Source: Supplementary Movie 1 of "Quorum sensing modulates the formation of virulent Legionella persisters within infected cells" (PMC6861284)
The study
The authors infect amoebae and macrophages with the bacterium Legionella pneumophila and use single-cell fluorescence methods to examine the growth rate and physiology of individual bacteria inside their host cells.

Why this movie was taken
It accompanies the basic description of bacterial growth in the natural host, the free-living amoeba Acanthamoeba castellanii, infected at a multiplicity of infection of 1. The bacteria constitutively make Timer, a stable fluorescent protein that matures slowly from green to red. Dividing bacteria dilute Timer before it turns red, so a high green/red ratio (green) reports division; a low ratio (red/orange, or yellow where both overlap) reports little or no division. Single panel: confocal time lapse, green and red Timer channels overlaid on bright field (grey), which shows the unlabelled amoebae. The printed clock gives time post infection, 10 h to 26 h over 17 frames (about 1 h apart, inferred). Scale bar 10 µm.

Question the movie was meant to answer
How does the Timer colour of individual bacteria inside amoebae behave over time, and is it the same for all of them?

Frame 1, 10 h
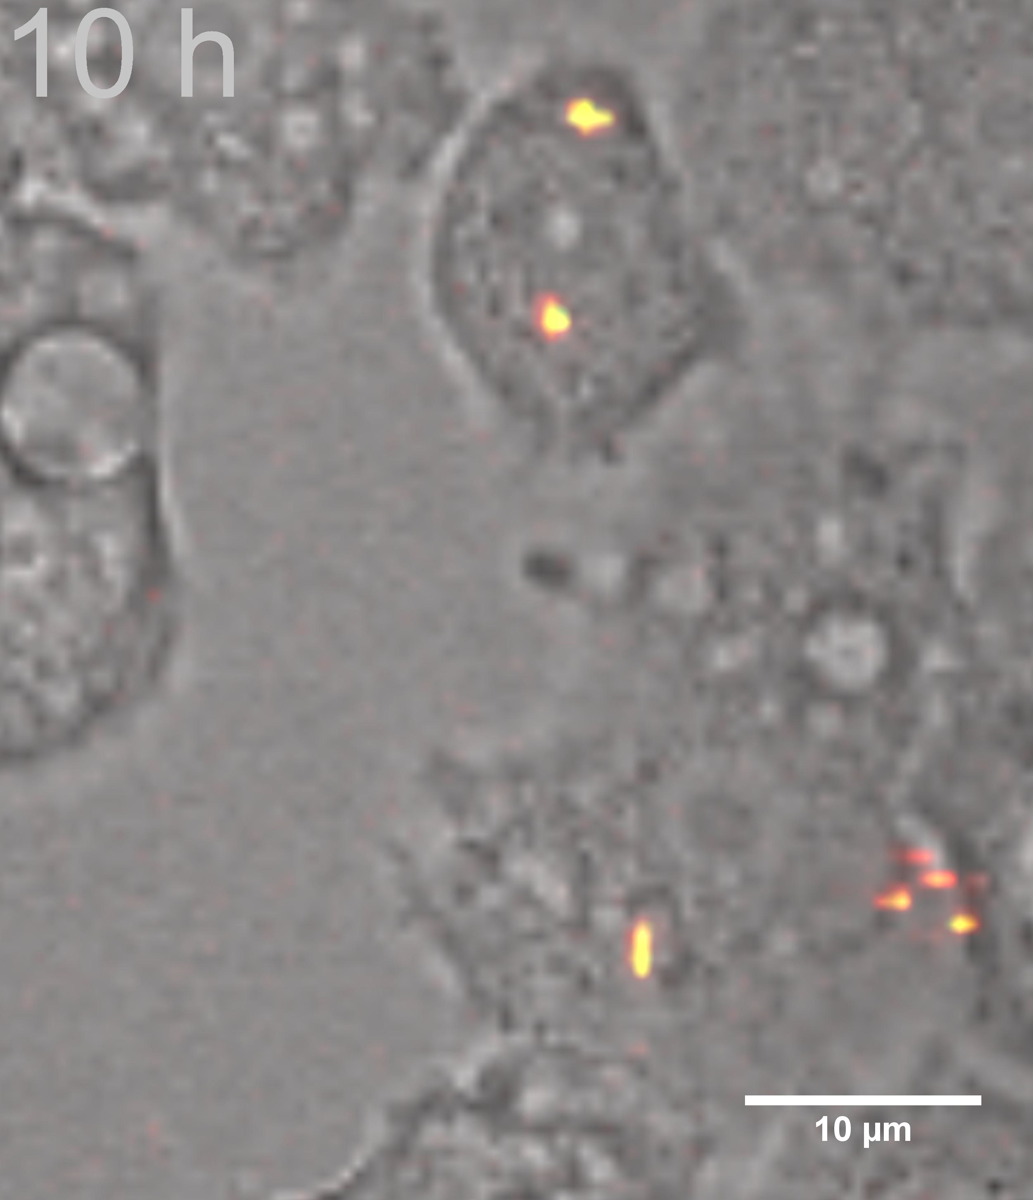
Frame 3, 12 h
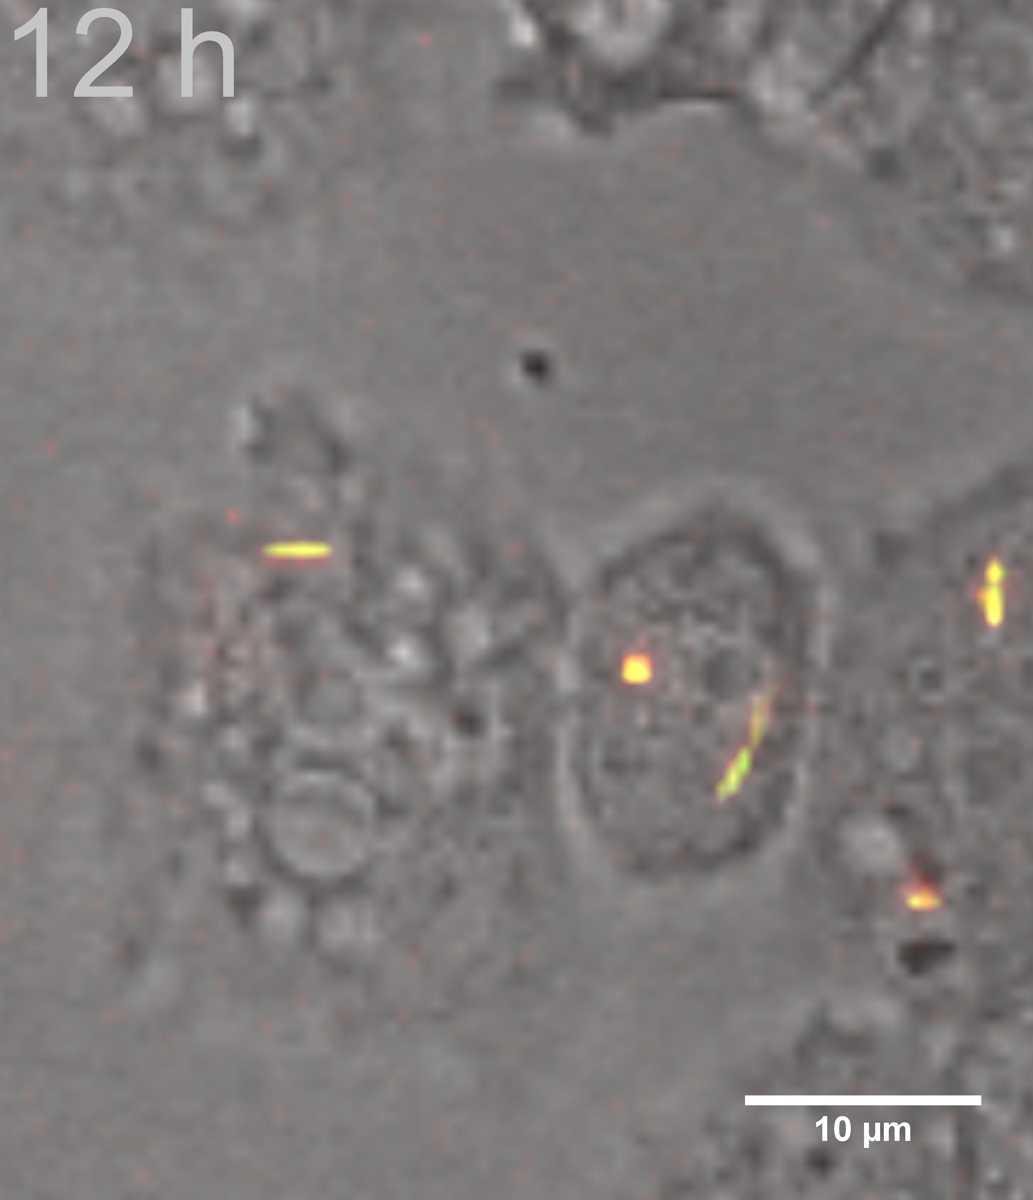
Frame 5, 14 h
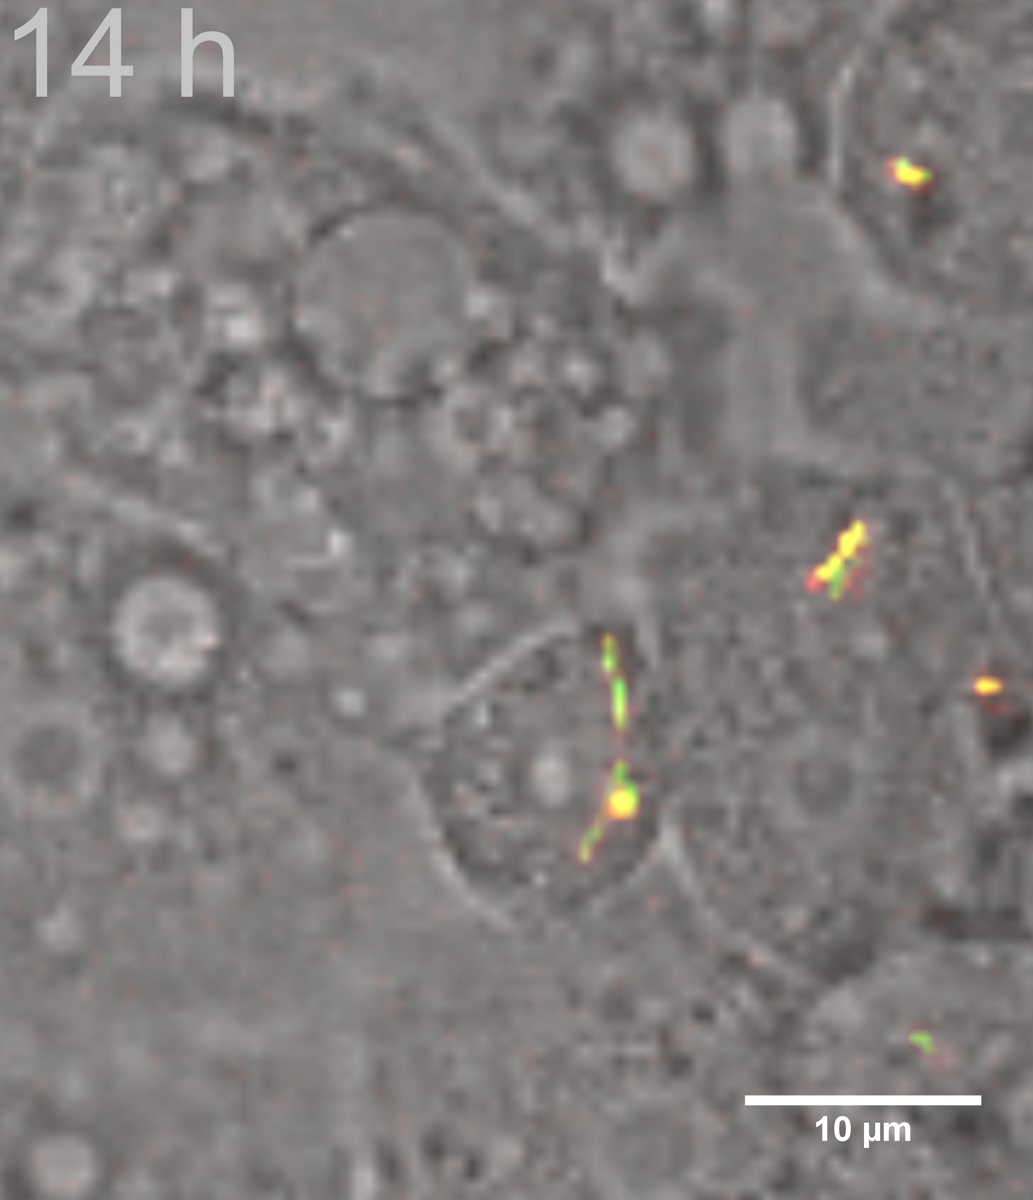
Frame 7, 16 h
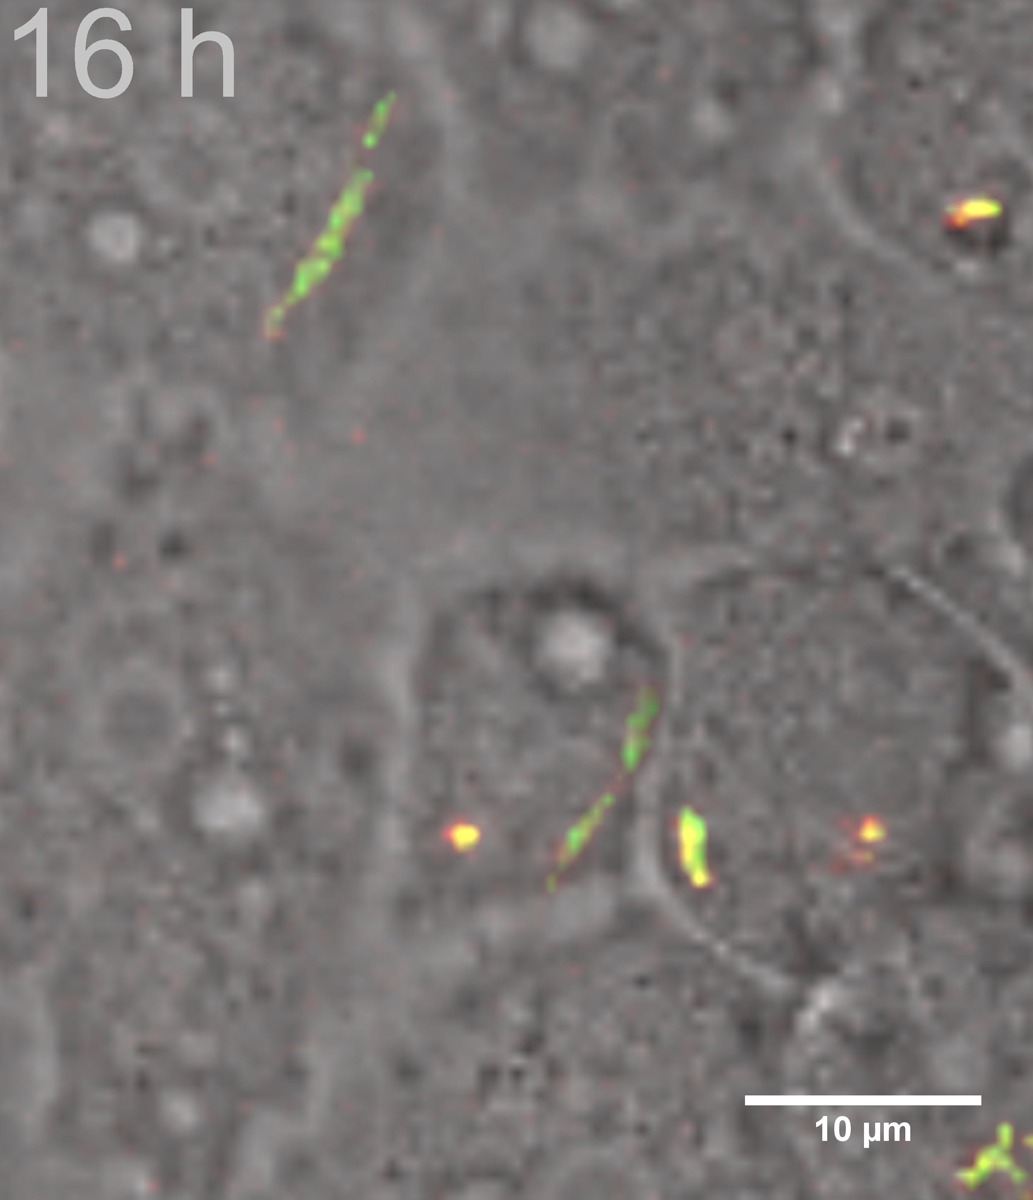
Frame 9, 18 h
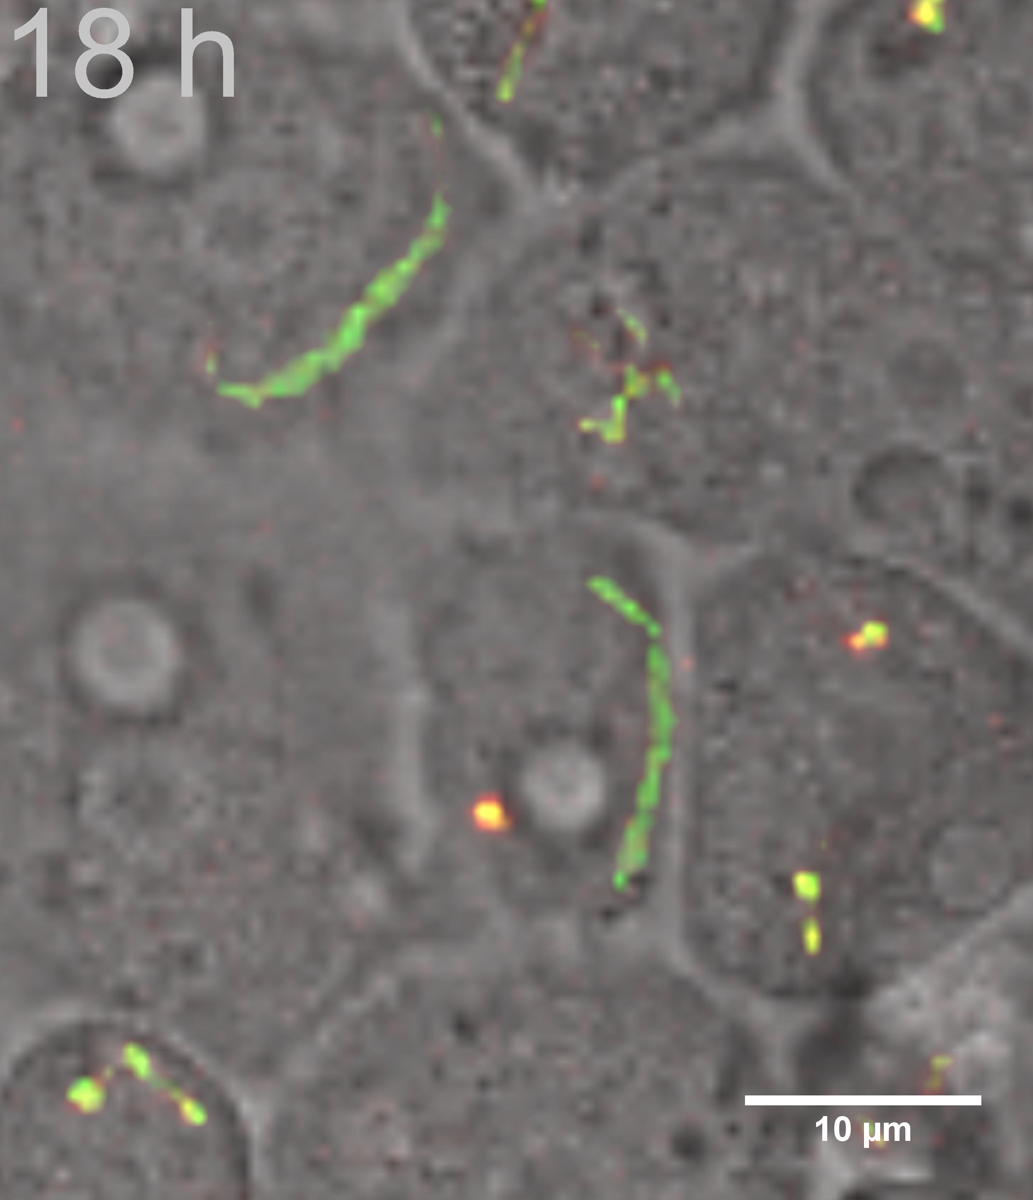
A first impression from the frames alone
A single bacterium-sized focus keeps its mature Timer for the whole movie while a sibling lineage expands in the same cytoplasm. Seen: from 12 h to 26 h the focus stays single and rich in mature Timer, while the chain in the same host goes from about 5 µm of single-file rods to a band about 14 µm long and up to 3.5 µm wide, low in mature Timer. The focus comes within about 1–2 µm of the chain at 21 and 23 h without changing. Established: a stable, slowly maturing reporter is retained when cells do not divide. Inference: host nutrition and a short lag are poor explanations. A vacuole-level difference, a bacterium-intrinsic arrest, or death before 12 h remain. The movie shows divergence but not viability.

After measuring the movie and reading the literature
One Legionella stays single while its neighbour multiplies
Inside one amoeba, a single orange Legionella spot keeps its old colour in all 17 hourly frames while another bacterium beside it multiplies into a large green band, which is the very pair that the authors mark with an arrowhead in their supplement.

What cannot be tested comes first. The movie has no viability dye, no vacuole marker, no z-stack and one frame per hour, and it offers one trackable pair in one amoeba. The claim is limited to that pair.

Two compact Timer signals lie in one ovoid amoeba at 10 h. One becomes a chain and then a thick green band. The other is found once in 17 of 17 frames, with displayed red/green 1.39 at the start and 1.35 at the end and no trend. The partner falls from 1.12 to 0.11 and grows from about 2 to 39 µm² between 13 and 26 h, about four doublings. That fall is the positive control: a dividing focus should have shown it. No frame shows a second red-rich spot nearby. At 21 and 23-25 h the focus is 1.2-1.5 µm from the band, and its ratio is the same as elsewhere (1.38 against 1.37).

Some measurements go against a perfectly unchanged focus. Its thresholded area falls weakly (p = 0.026), and it is round in 17 of 17 frames while other orange bacteria have a median aspect of 1.9. Both colours are clipped, so continued Timer synthesis cannot be read. At 23 and 26 h the host outline is unclear, and 'sibling' is not established.

The first reader's interpretation is fair: whole-host nutrition or a short lag explain the pair poorly, while death, vacuole or bacterial state remain open. The paper narrows this for populations, not for this bacterium: 95% viable, about 85% regrowth in amoebae, marker-positive vacuoles. Movie 2 agrees, with 3 of 3 followed nongrowers turning green. On the other side, Fig. 4b shows nongrower numbers falling to about 45% by 22-30 h. I put a nongrower of the authors' kind at about 80% and a dead or damaged cell at about 15%.

The finding is already in the source. Supplementary Fig. 2a is six stills of this movie with an arrowhead on this focus. Supplementary Fig. 3a and Fig. 5 show similar mixed amoebae, and the text says that growth rates differ within the same host cell. The panel times differ from the movie clock by an hour in five of six panels. Later papers repeat the phenomenon in clinical isolates (PMC10434508) and alter it by NO receptors (PMC11237717); same-host independence was tested for Listeria (PMC10478088).

Only the round shape is left unreported in what I read, and an upright rod explains it as well.

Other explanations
1) Dead, damaged or partly digested bacterium holding stable Timer: about 15%. For: round in 17 of 17 frames, weak area decline, nongrower loss in Fig. 4b. Against: 95% viability, Timer synthesis and regrowth in the population. Needs a viability dye; cannot be run here.
2) Different bacteria at different times: about 2-3%. For: 1 h gaps, moving amoebae. Against: exactly one such focus per frame, steady colour; the authors track it as one. Needs denser imaging.
3) Divides and sheds daughters out of plane: about 2%. Against: its ratio would fall as the partner's does (1.12 to 0.11); 0 of 17 frames show a red-rich satellite. Out-of-plane daughters cannot be seen directly.
4) Autofluorescent debris: under 1-2%. Authors separate Timer signal from debris by cytometry; not tested in the movie.
Whole-host nutrition or a short lag are poor explanations for this one pair, since the partner grows in the same host and the focus is still arrested at 26 h. Bacterium-intrinsic state and vacuole-level difference are not separable here. The paper finds marker-positive vacuoles around nongrowers and fewer nongrowers in quorum-sensing mutants (Fig. 7), which argues against a simple failed vacuole for the population only.

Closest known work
Nearest: PMC6861284 (source, opened): same focus, same movie, arrowed, plus viability and vacuole tests on populations; nothing is left as new except the unmeasured round shape. PMC10434508 (opened in passages): single nongrowing Timer Legionella in amoebae in clinical isolates by imaging cytometry; no tracked pair in the passages read. PMC11237717 (opened in passages): NO receptors change the growing/nongrowing ratio in A. castellanii with the same Timer plasmid; population level. PMC10478088 (opened in passages): Listeria in macrophages, independent fates of bacteria in the same host cell, tested in 167 cells; other pathogen and a statistical test that one pair cannot give.

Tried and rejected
Brightness of the focus as a test of continued Timer synthesis: rejected, both colours clipped. 'No size trend': withdrawn, the area falls weakly. Movie 2 as a repeat: rejected, no mixed host. Neighbouring amoeba as a second pair: rejected, spots not trackable. Tumbling-rod test: a 2.2 µm rod gives aspect below 1.5 in 12% of random views, but frames are dependent and confinement can hold a rod upright. Search for round Legionella in amoebae: no matching title or abstract, none opened.

